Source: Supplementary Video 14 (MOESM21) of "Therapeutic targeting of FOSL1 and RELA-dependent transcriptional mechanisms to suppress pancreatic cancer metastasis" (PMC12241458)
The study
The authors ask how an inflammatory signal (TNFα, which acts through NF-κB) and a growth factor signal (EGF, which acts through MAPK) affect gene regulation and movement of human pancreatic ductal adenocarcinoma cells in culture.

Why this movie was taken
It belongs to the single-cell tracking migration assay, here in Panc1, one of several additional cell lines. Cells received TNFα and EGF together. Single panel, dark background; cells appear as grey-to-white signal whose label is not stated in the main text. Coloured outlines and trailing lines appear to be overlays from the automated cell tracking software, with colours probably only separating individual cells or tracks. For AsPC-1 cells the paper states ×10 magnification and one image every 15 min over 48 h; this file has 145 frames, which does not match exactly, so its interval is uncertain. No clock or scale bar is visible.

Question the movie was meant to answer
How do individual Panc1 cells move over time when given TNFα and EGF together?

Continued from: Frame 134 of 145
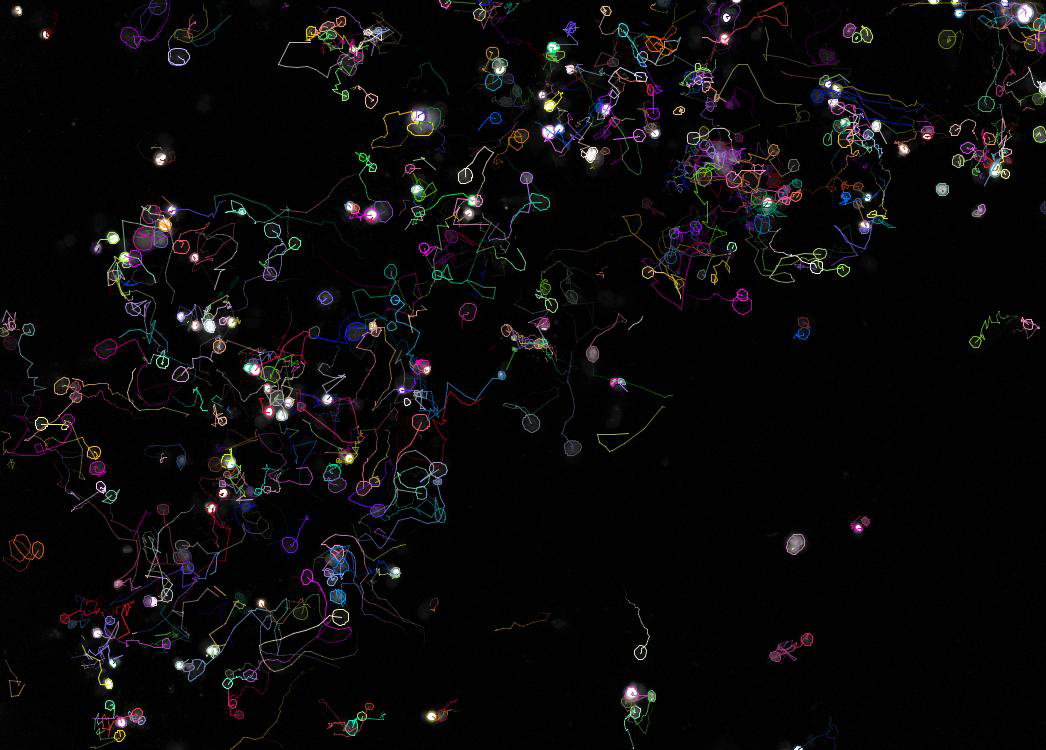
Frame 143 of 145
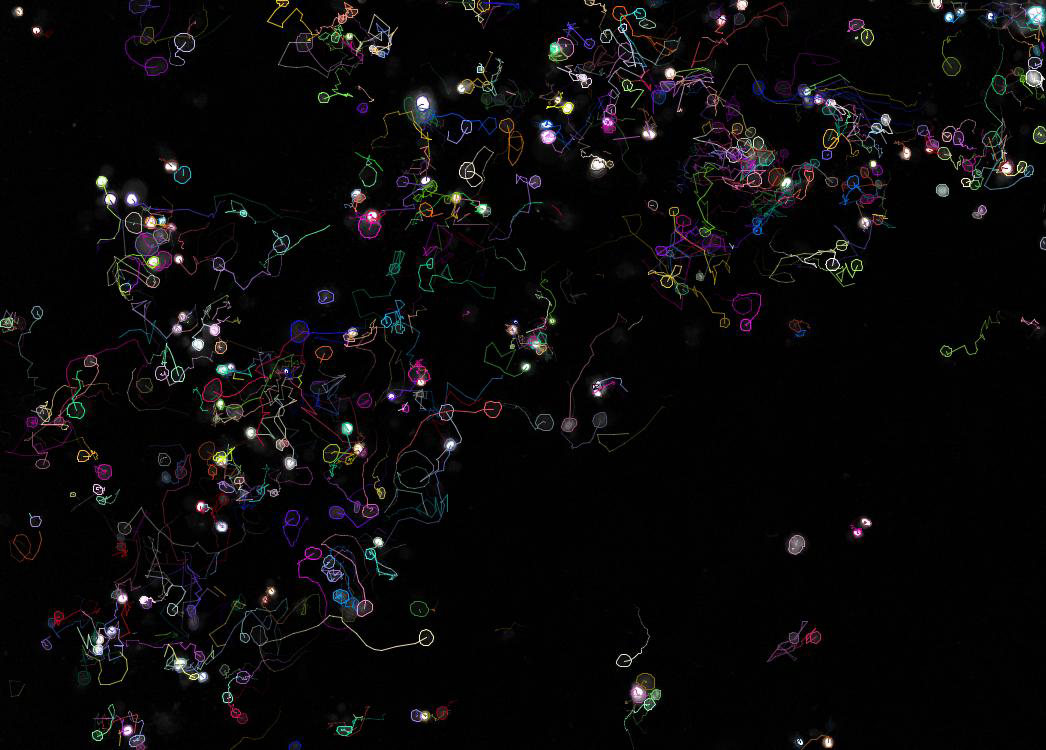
Panc1 cells are still starting new excursions near the end of the movie, so the population has neither stopped nor formed a front. Below the lower-left island, one nucleus turns outward and covers about five diameters of bare substrate, moving faster toward the end. Another leaves the central island quickly, then slows as it nears dim nuclei in the gap. Probably their Rac-driven fronts are independent, with contact perhaps slowing the second.

The nucleus that condensed while crossing the gap becomes very bright within a frame and stays compact for the whole interval, yet wanders in a loop with a faint haze beside it. It does not divide. A bright body that began as an ordinary crawling nucleus shows that at least some bright bodies are late states of live cells, probably dying or mitotically arrested, and that such bodies can still be displaced. In the open area, the condensed daughter is joined by a second compact body that brightens in the same way, perhaps its sister.

In the central-left group, two very bright neighbours move steadily apart, about four small diameters by the end; they already existed separately. The bright body near the upper central group enlarges, still unsplit.

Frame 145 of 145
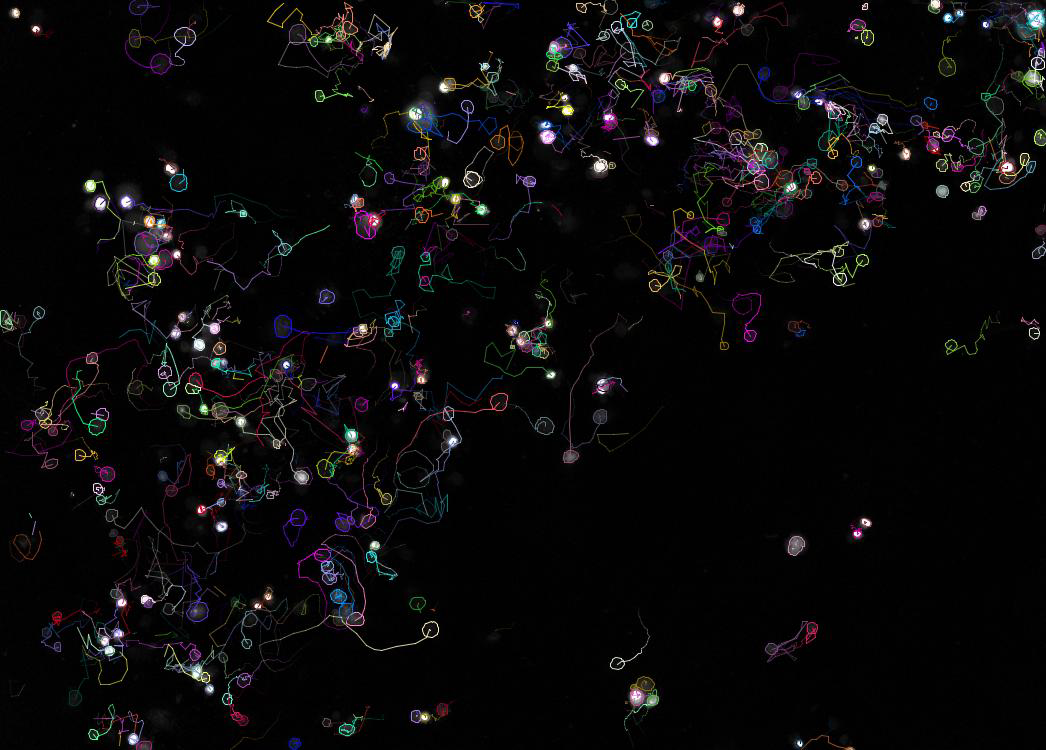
Panc1 cells are still starting and stopping independently when the movie ends. In the gap beside the central island, the compact bright body moves about two diameters farther out in two equal steps, while the dim nuclei around it barely shift. Active crawling by a still-living condensed cell, or passive displacement of a rounded, weakly attached one, could both do this. Below the lower-left island, the nucleus that had sped up almost stalls with no neighbour near, probably because its Rac-driven front weakened. The nucleus leaving the central island also slows.

In the central-left group, the two very bright neighbours keep moving apart. The bright body near the upper central group shrinks back without splitting, so its enlargement was not progress toward division. The two compact bodies in the open area also stay bright and undivided.

Overall, these TNFα/EGF-treated cells move mostly singly, in bouts, with unstable polarity, while some divide and others condense without dividing. Attributing that to either ligand requires the vehicle movie and single treatments.

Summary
Panc1 cells moved mainly as individuals, in bouts of crawling, pausing and repolarising; only frame numbers are reliable, because the interval is uncertain. Many were wandering by frame 16. Some crossed between islands by frame 48, while others curved around cluster edges, as if neighbours deflected their fronts without stopping them. One margin cell circled out, rejoined its island, then left across bare substrate (76) and stalled (81), so contact does not explain persistence. The exception was a block of three touching nuclei that travelled together out of the lower-left island and back (about 46–117). Excursions continued to frame 145, yet the large open area stayed mostly empty, with no collective front. Cells also divided: clear plate and split sequences occurred around frames 27–30, 32–33, 66–68 and 85–87. Other nuclei condensed late and stayed bright without dividing (104, 109, 134 onward).

From other work, EGF–ERK signalling promotes actin-based protrusion, and TNFα rapidly moves RELA into Panc1 nuclei and changes transcription within hours [PMC11524587]. That Rac-driven fronts underlie these bouts is my inference; no pathway activity or protrusion was visible here.

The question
Partly answered. Under TNFα plus EGF, Panc1 cells move unevenly: some travel several nuclear diameters, others barely move, and the mobile ones turn, pause and reverse often (frames 16, 48, 76, 111). A coarse comparison with the paired vehicle movie suggests more displacement with treatment: about 0.9 versus 0.7 nuclear diameters net per 12 frames at the median, and 18% versus 8% of tracks exceeding about two diameters. Path straightness was the same (about 0.4), so the difference lies in speed rather than persistence. This is one field each, with different cell arrangement, and treated nuclei dimmed more, so it is suggestive only. Single ligands are needed to separate the two signals. Identity swaps in crowded groups, two open-area runners probably drifting in flow, and the missing scale and interval limit quantification.

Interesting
1. Three nuclei stay in contact through a run, a reversal and a return (46–117), while a follower goes its own way. One multinucleated cell is the simplest reading; a tightly adhering trio is the alternative. Very sure of the movement, moderately sure of the reading. Test with a membrane label and cadherin blocking.

2. Persistent bright bodies can arise from ordinary nuclei: one partner of a rotating doublet (104), a body left where two sisters had formed (109), and a cell crossing a gap (134) each condensed and stayed bright without dividing. Normal divisions here cleared within a few frames, so delayed mitosis or death is likely. TNFα need not be the cause; some live DNA dyes cause DNA damage and cell-cycle delay [PMC5962532], and this label is unstated. Test with H2B and caspase-3/7 reporters, comparing treatments and unlabelled cells.

3. An unusually large labelled body stretches outward, then snaps back by more than its length (120–128). This could be front detachment followed by myosin contraction, perhaps in a polyploid cell. Fairly sure of the recoil, unsure of the mechanism. Test with DNA and actin labels, traction force microscopy and blebbistatin.

